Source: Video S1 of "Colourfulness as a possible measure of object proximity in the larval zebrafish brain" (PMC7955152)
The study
The authors use mesoscale two-photon imaging to measure how neurons across the brain of 6-7 day old zebrafish larvae respond to widefield light of different wavelengths, at light onset (On) and light offset (Off).

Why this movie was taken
It shows the basic recording from one fish. Neurons express the calcium sensor H2B-GCaMP6f in their somata (greyscale, brighter when calcium rises). Imaging planes are bent to follow the brain's curvature. 3 s flashes from 13 LED bands, UV to red, are presented in sequence; data are averaged over 4 stimulus loops and played at 5x real time. First segment: nine panels, from three consecutive scans of three planes each (whether rows or columns are scans is not stated), with a clock and a coloured disc at lower left, presumably marking the stimulus. Second segment: the central panel alone, turned upright and repeated 13 times, one per wavelength, played in synchrony. No scale bar is given.

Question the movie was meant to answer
Does brain activity change when light of each wavelength goes on or off, and how does this differ between wavelengths and brain regions?

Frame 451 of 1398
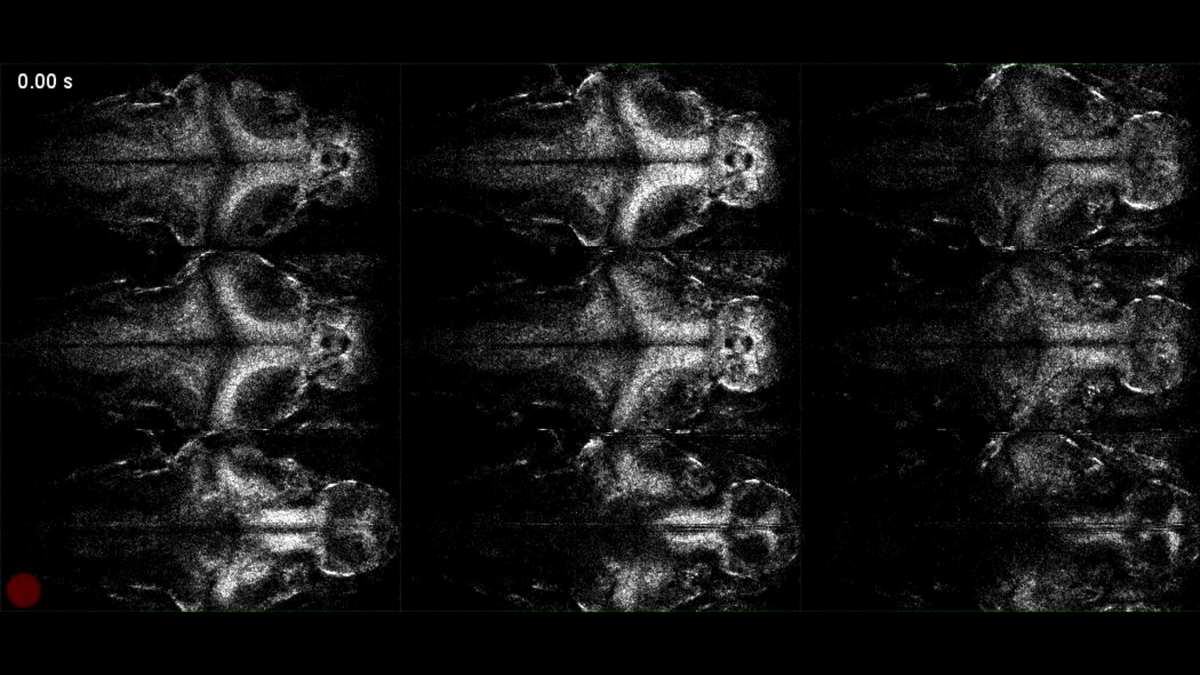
The larval zebrafish brain carries light signals from the eyes through the midbrain and forebrain to the hindbrain. Four cone types, tuned from UV to red, feed retinal ganglion cells, whose axons cross to the tectum and to pretectal and thalamic targets. Those regions pass signals to wider circuits, and the pineal and deep-brain opsins also sense light directly. The flashes test which populations respond to onset or offset at each wavelength.

H2B holds GCaMP6f in the nuclei, so packed cell bodies glow while neuropil stays dark. The tectum shows this plainly: its periventricular neurons form bright bands around the dark neuropil where retinal axons end. The hindbrain tapers behind it on either side of the midline. In front, cells surround two dark cores that lie one behind the other on the midline. Habenular neuropils would sit left and right, so these are more likely midline epithalamic spaces or tracts, with the habenulae probably among the rounded cell groups on either side. Rounded forebrain lobes appear more fully in the apparently deeper planes.

The clock reads zero and the dim disc suggests a long-wavelength stimulus, though whether it is already on is unclear. The tectal bands, medial cell groups and cells around the midline cores are brightest, but cell density, expression and depth set this pattern along with calcium. This averaged frame is therefore a starting reference, and cannot yet show a light response.

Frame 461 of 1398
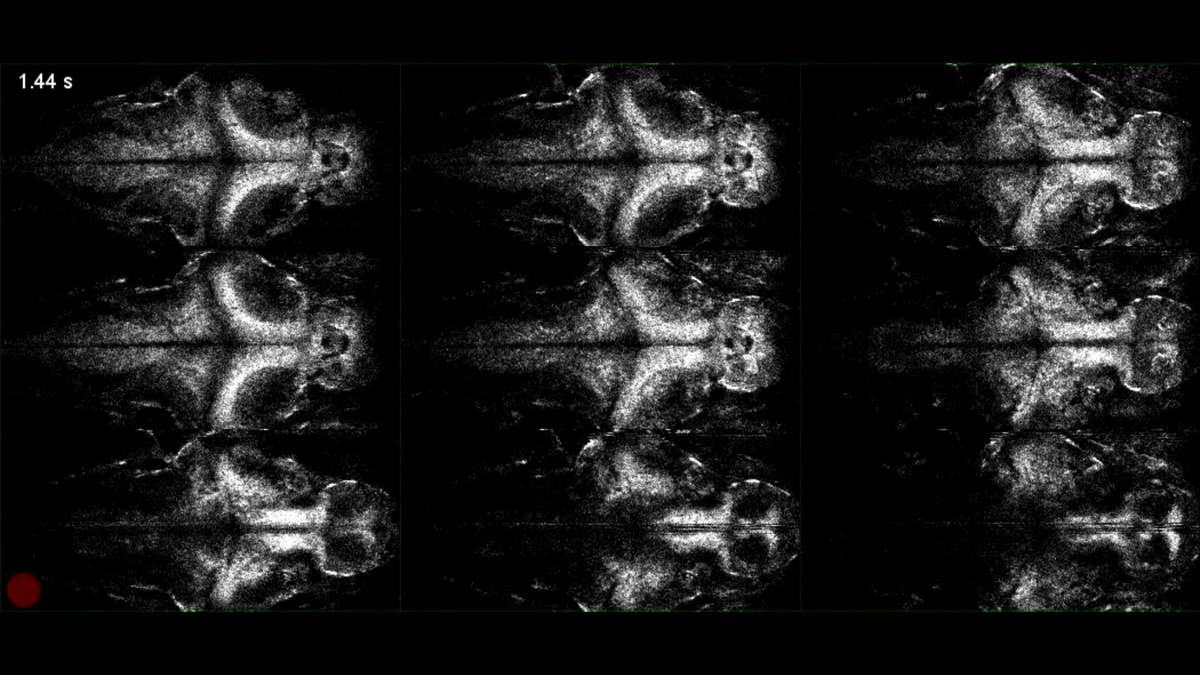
Neurons across the midbrain and neighbouring regions are raising their calcium, most likely an On response to long-wavelength light. The increase is small at 0.48 s and clear by 0.96 s. It is largest in one set of planes, the deeper-looking ones, where the tectal bands about double in brightness by 1.44 s and the paired medial columns (probably medial tectum or thalamic-pretectal cells) and the tissue just behind the tectum brighten on both sides. Elsewhere the tectal bands gain about a quarter. The bright forebrain outline barely changes, which argues against a uniform gain in detection, yet cells inside the deep forebrain lobes, beside the midline, also brighten.

Red-sensitive cones probably start this drive, passing it through retinal ganglion cells to tectum and pretectum. The gradual rise fits the slow nuclear calcium sensor, so spiking may have begun earlier. A late Off response to an earlier stimulus could contribute, and the coming offset should help separate the two.

Cells around the midline cores in front of the tectum hold nearly constant, gaining only a few percent. At this scale they are neither strongly driven nor suppressed by the light.

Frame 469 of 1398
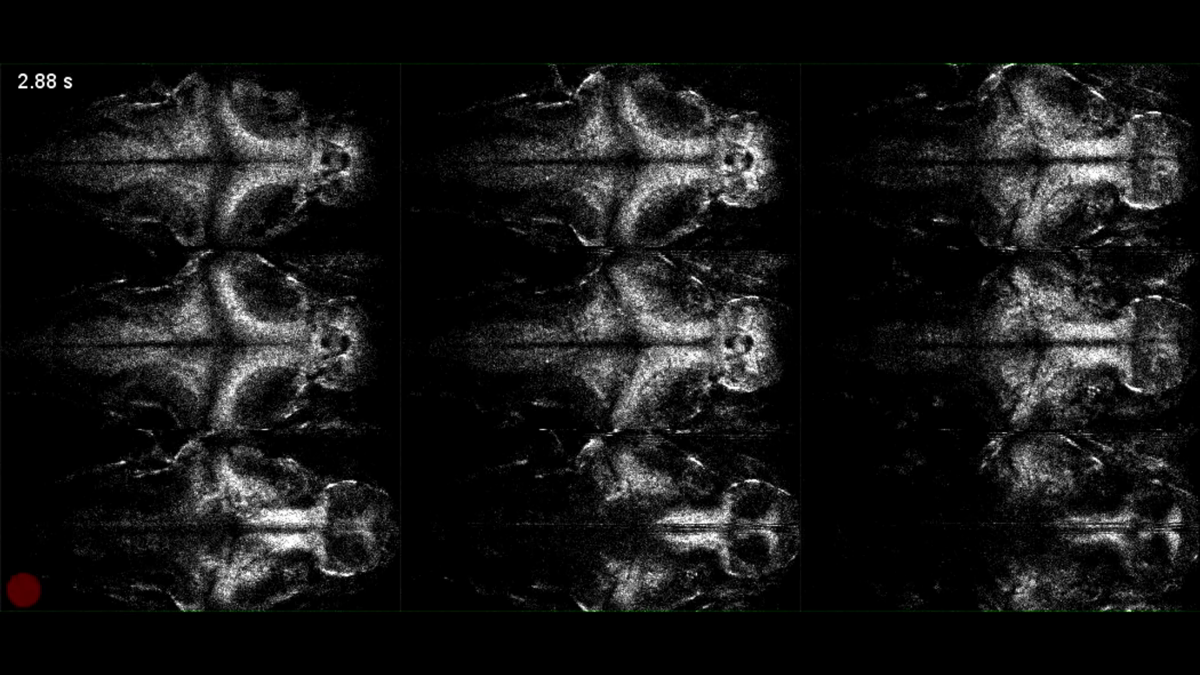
Midbrain neurons are losing calcium again although the stimulus disc is unchanged, so their response to long-wavelength light looks transient. The deep tectal bands and medial columns are brightest between about 1 and 2 s, then fade gradually to 2.88 s on both sides, the tectal bands by about 10 to 20% from their 1.44 s level, but stay well lit. Nuclear calcium clears slowly, so firing probably dropped before the fade became visible. Adaptation in the retina and inhibition within the tectum could both cut the drive, leaving these cells to signal mainly the change in light. If the disc does not track the flash exactly, a decaying late Off response remains possible.

Cells beside the midline in the deep forebrain lobes fade with the midbrain, so they probably share its drive. Cells around the midline cores change by only a few percent, slightly downward, which argues against bleaching or a uniform drop in detection.

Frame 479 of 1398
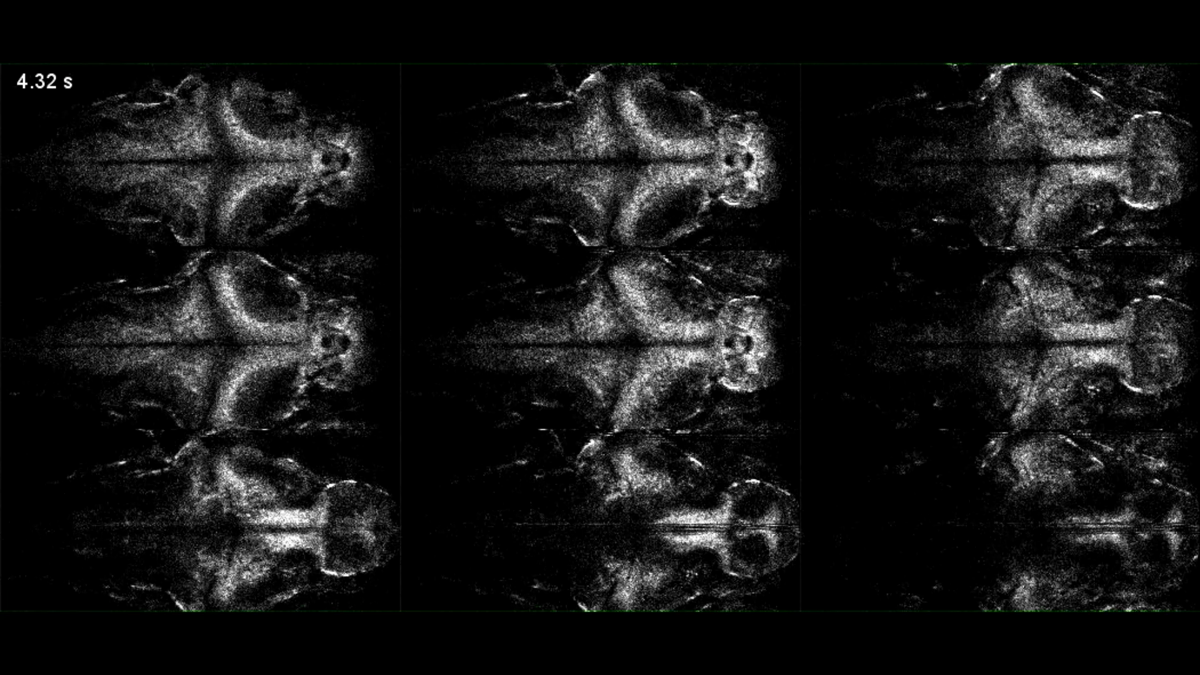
Midbrain neurons nearly stop losing calcium as the light goes off, which suggests a weak Off response. The stimulus disc is gone by 3.36 s, as expected for a 3 s flash that began near clock zero. In two sets of planes the tectal bands, which had been fading quickly during the light, lose less than a tenth of their signal through 4.32 s. Some of the deeper midbrain cells even gain slightly near 3.8 to 4.3 s. Most of the deeper-looking planes keep dimming gradually on both sides.

This is far smaller than the onset response, so the earlier rise still reads as an On response. Decay from adaptation and slow clearance of nuclear calcium would be expected to continue smoothly; a pause in it implies some new firing after light-off, probably through retinal Off cells or release from inhibition. The effect is modest, and averaging could hide Off groups that differ from the majority. Cells around the midline cores show no clear change at offset.

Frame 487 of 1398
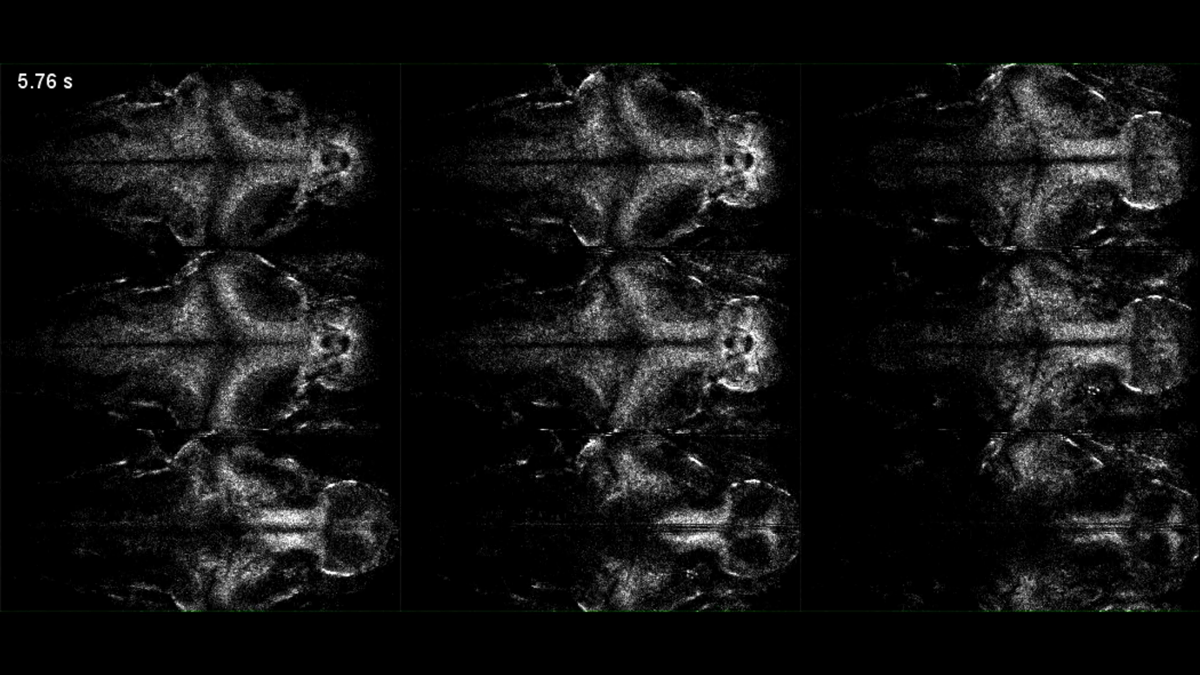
Midbrain neurons now return toward rest in the dark, faster than just after the light went off. From 4.32 to 5.76 s the tectal bands lose about 15 to 25% of their signal on both sides in every set of planes, and the medial columns and the cells just behind the tectum fade with them. The weak Off drive that had slowed the decline has therefore probably ended, and no later rebound follows. The decline fits nuclear calcium clearing after firing has dropped, though small Off groups could still be averaged out or hidden beneath it.

Cells around the midline cores change by only a few percent and in different directions in different planes, so the midbrain fade is not a global loss of signal. Other larval zebrafish work shows that thalamic input carries light On and Off signals to the habenula, where some cells are excited and others inhibited [PMC5670518]. Opposite responses in neighbouring cells could cancel at this scale.

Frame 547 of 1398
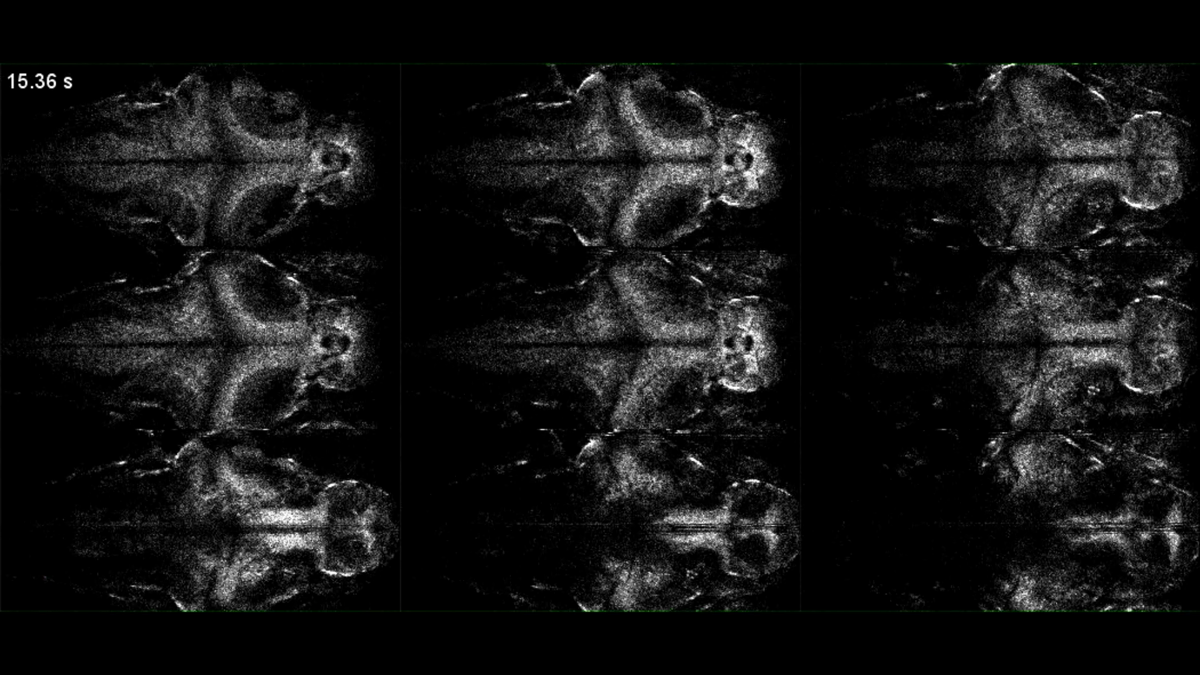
Midbrain neurons show almost no response to the second red flash, then respond to the third. The second disc is on from 6.24 s and gone by 9.12 s, and calcium in the medial columns and tectal bands keeps falling right through it, on both sides, with only a slight bump near 10 s in one set of planes. Under these conditions, the second red recruits little net On or Off drive.

The third disc is on by 12.00 s, when the midbrain is at its dimmest. The tectal bands brighten within about 1 s, by about a third to two thirds in most planes, and peak near 13.5 to 14 s. They ease slightly before the light ends, so this On response is transient too. At 15.36 s, just as the disc disappears, they are climbing again in every set of planes, which points to a fast Off contribution beginning at offset.

Cells around the midline cores gain a few percent with the flash. The similar timing in all planes suggests a shared retinal drive whose size depends strongly on which red is shown.

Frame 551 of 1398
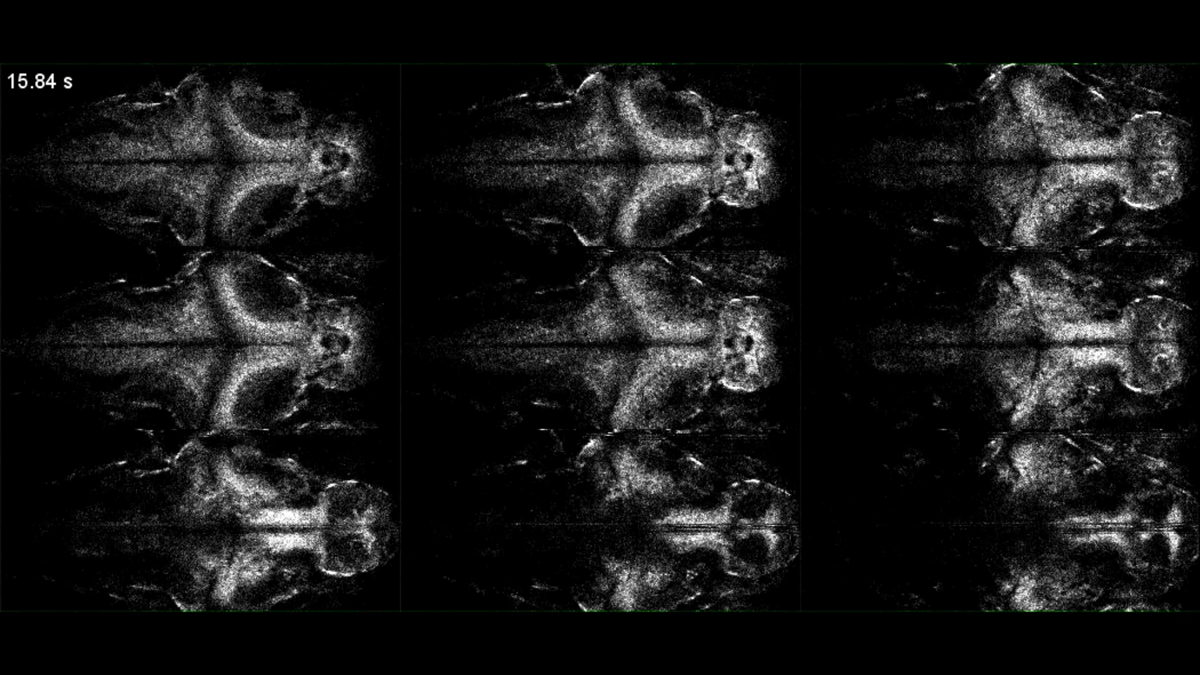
Midbrain neurons raise their calcium abruptly just after the third red flash ends, a clear Off response. Within one 0.48 s clock step the tectal bands, medial columns and tissue just behind the tectum brighten on both sides in all planes, by more than half in the tectal bands of the deeper-looking set and by about a quarter in the others. The bright forebrain outline barely changes, so this is not simply a detection gain, but cells inside the deep forebrain lobes, beside the midline, brighten too.

Calcium left over from the flash should decay, so this further rise suggests new firing. Retinal Off ganglion cells, or tectal and pretectal cells released from inhibition, could supply it. The first flash left only a pause in its decay and the second almost nothing, so Off drive may depend on wavelength, though trial history could matter too.

Planes with similar time courses are probably those scanned together. Differences between sets could therefore reflect depth and cell type, or the fish's state during one scan. Cells around the midline cores gain only a few percent.

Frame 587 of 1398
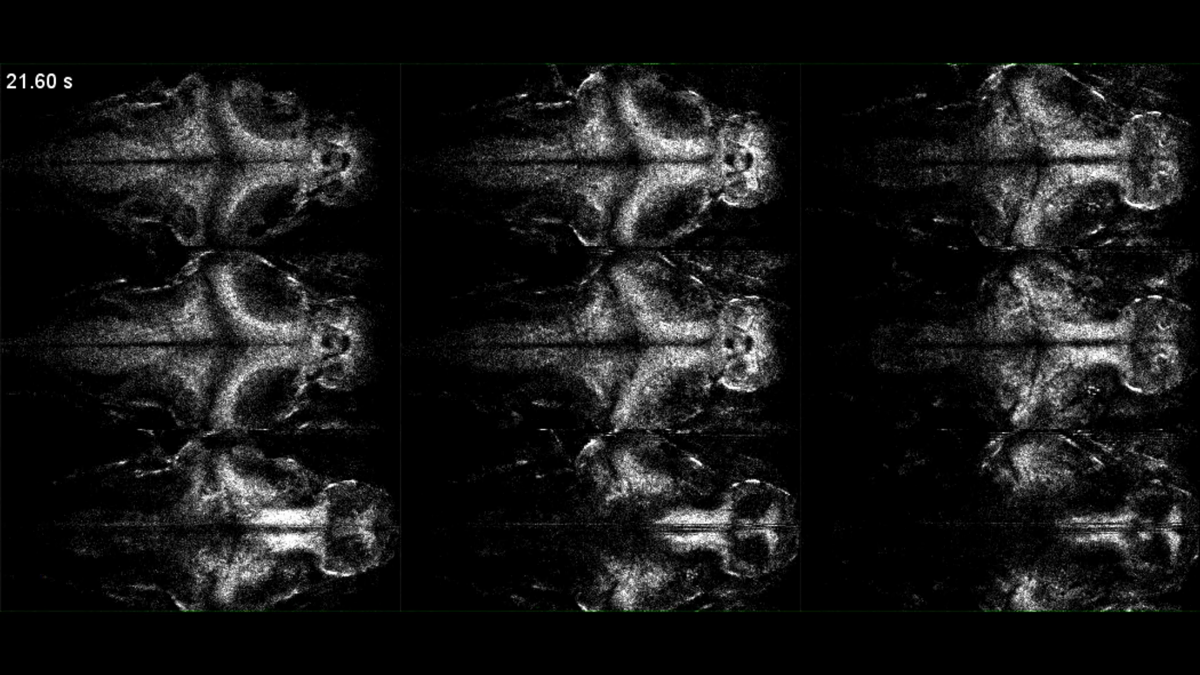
Midbrain neurons now show mainly an Off-type pattern: the preceding Off response peaks and declines, no clear rise follows the orange flash, and calcium rebounds once it ends. The Off response to the last red peaks near 16.3 to 16.8 s in every set of planes, nearly tripling the deeper-looking tectal bands since the end of that flash and adding about two thirds in the shallower ones. In the deeper planes it then decays steadily. In the others calcium levels off near 17.8 to 19 s and falls further only after orange light has come on at 18.24 s. By 21.60 s the disc is gone and tectal bands brighten on both sides, by about 20 to 40%.

A second rebound after offset makes chance movement less likely. Orange light may recruit little net On drive. The fall from a level plateau, soon after onset, fits inhibition that holds these cells down until darkness releases them, although delayed decay of the earlier Off response could contribute. Cells around the midline cores follow weakly, by a few percent.

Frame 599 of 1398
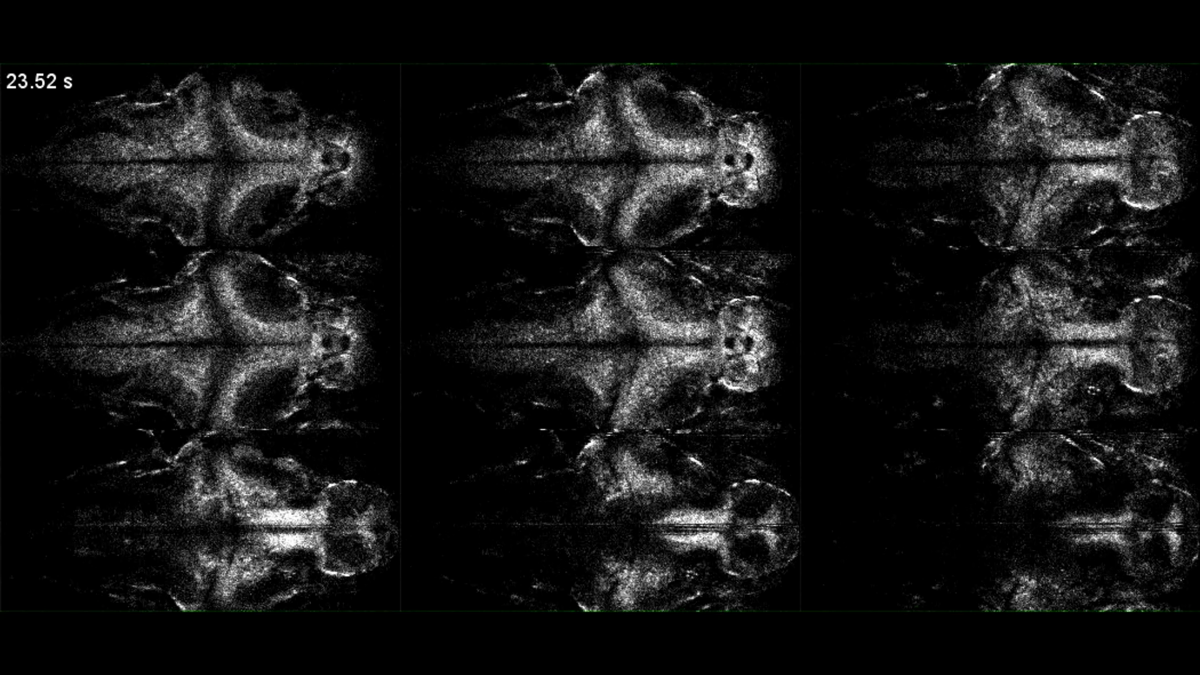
Midbrain neurons let their Off response to orange light fade while the fish is still in the dark. Calcium in the tectal bands, the medial columns and the tissue just behind the tectum stays near its peak until about 22.1 s, then falls on both sides through 23.52 s. These cells therefore seem to signal the moment light disappears rather than darkness itself, probably because Off drive from the retina adapts or local inhibition cuts it short. Firing likely dropped before the fade, since nuclear calcium clears slowly.

The deeper-looking planes fall most, by about a quarter in the tectal bands. Cells around the midline cores lose only a few percent, which argues against a general loss of signal.

The decay is under way before any new flash, so further dimming at the next onset would not by itself show suppression by light.

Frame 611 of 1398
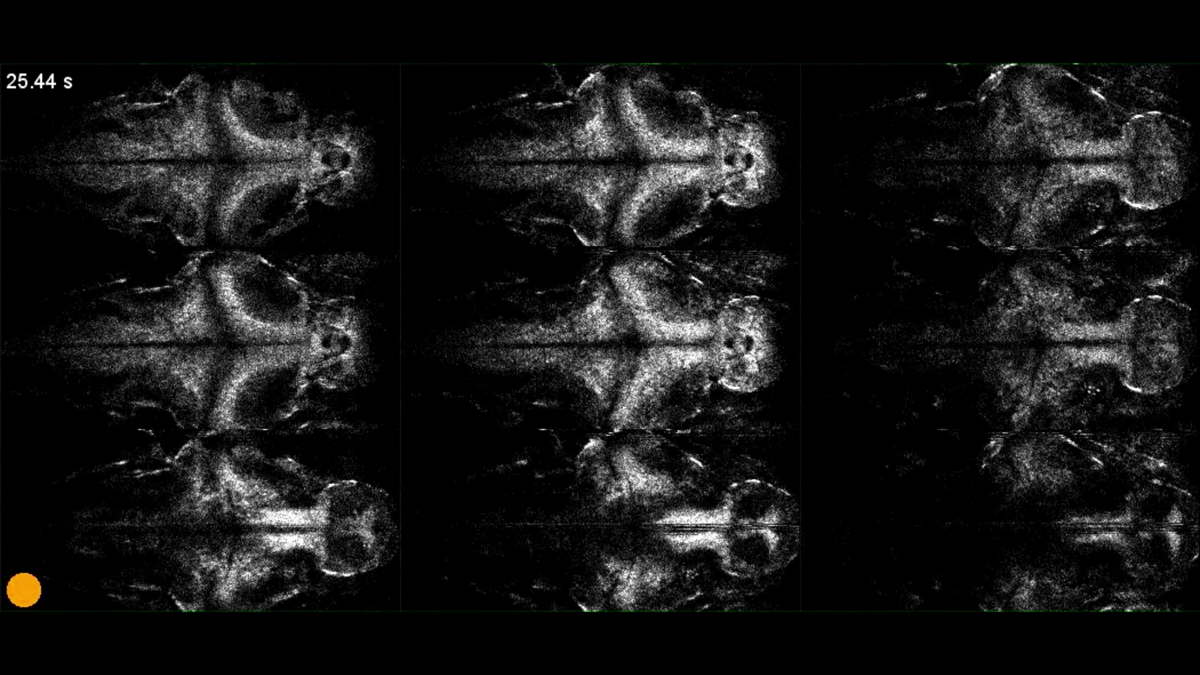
Midbrain neurons fire at light onset again, so On drive returns for this second orange-looking flash, presumably the next shorter band. The disc appears at 24.00 s with almost no change. By 24.48 s the tectal bands and the tissue just behind the tectum are brighter on both sides in the middle set of planes, where the bands peak at 24.96 s about a quarter above their level in the dark and ease slightly by 25.44 s. A neighbouring set rises about half as much. Such a fast rise, against a decaying Off response, implies new retinal drive, probably through red-sensitive and perhaps green-sensitive cones.

The deeper-looking set dims over the same period, either because its cells are suppressed or still decaying, or because the fish's state differed during one scan. Its decline slows rather than steepens after onset, so leftover decay is sufficient.

Cells around the midline cores gain a few percent in the middle set and hold steady in its neighbour, so this flash does not suppress them.

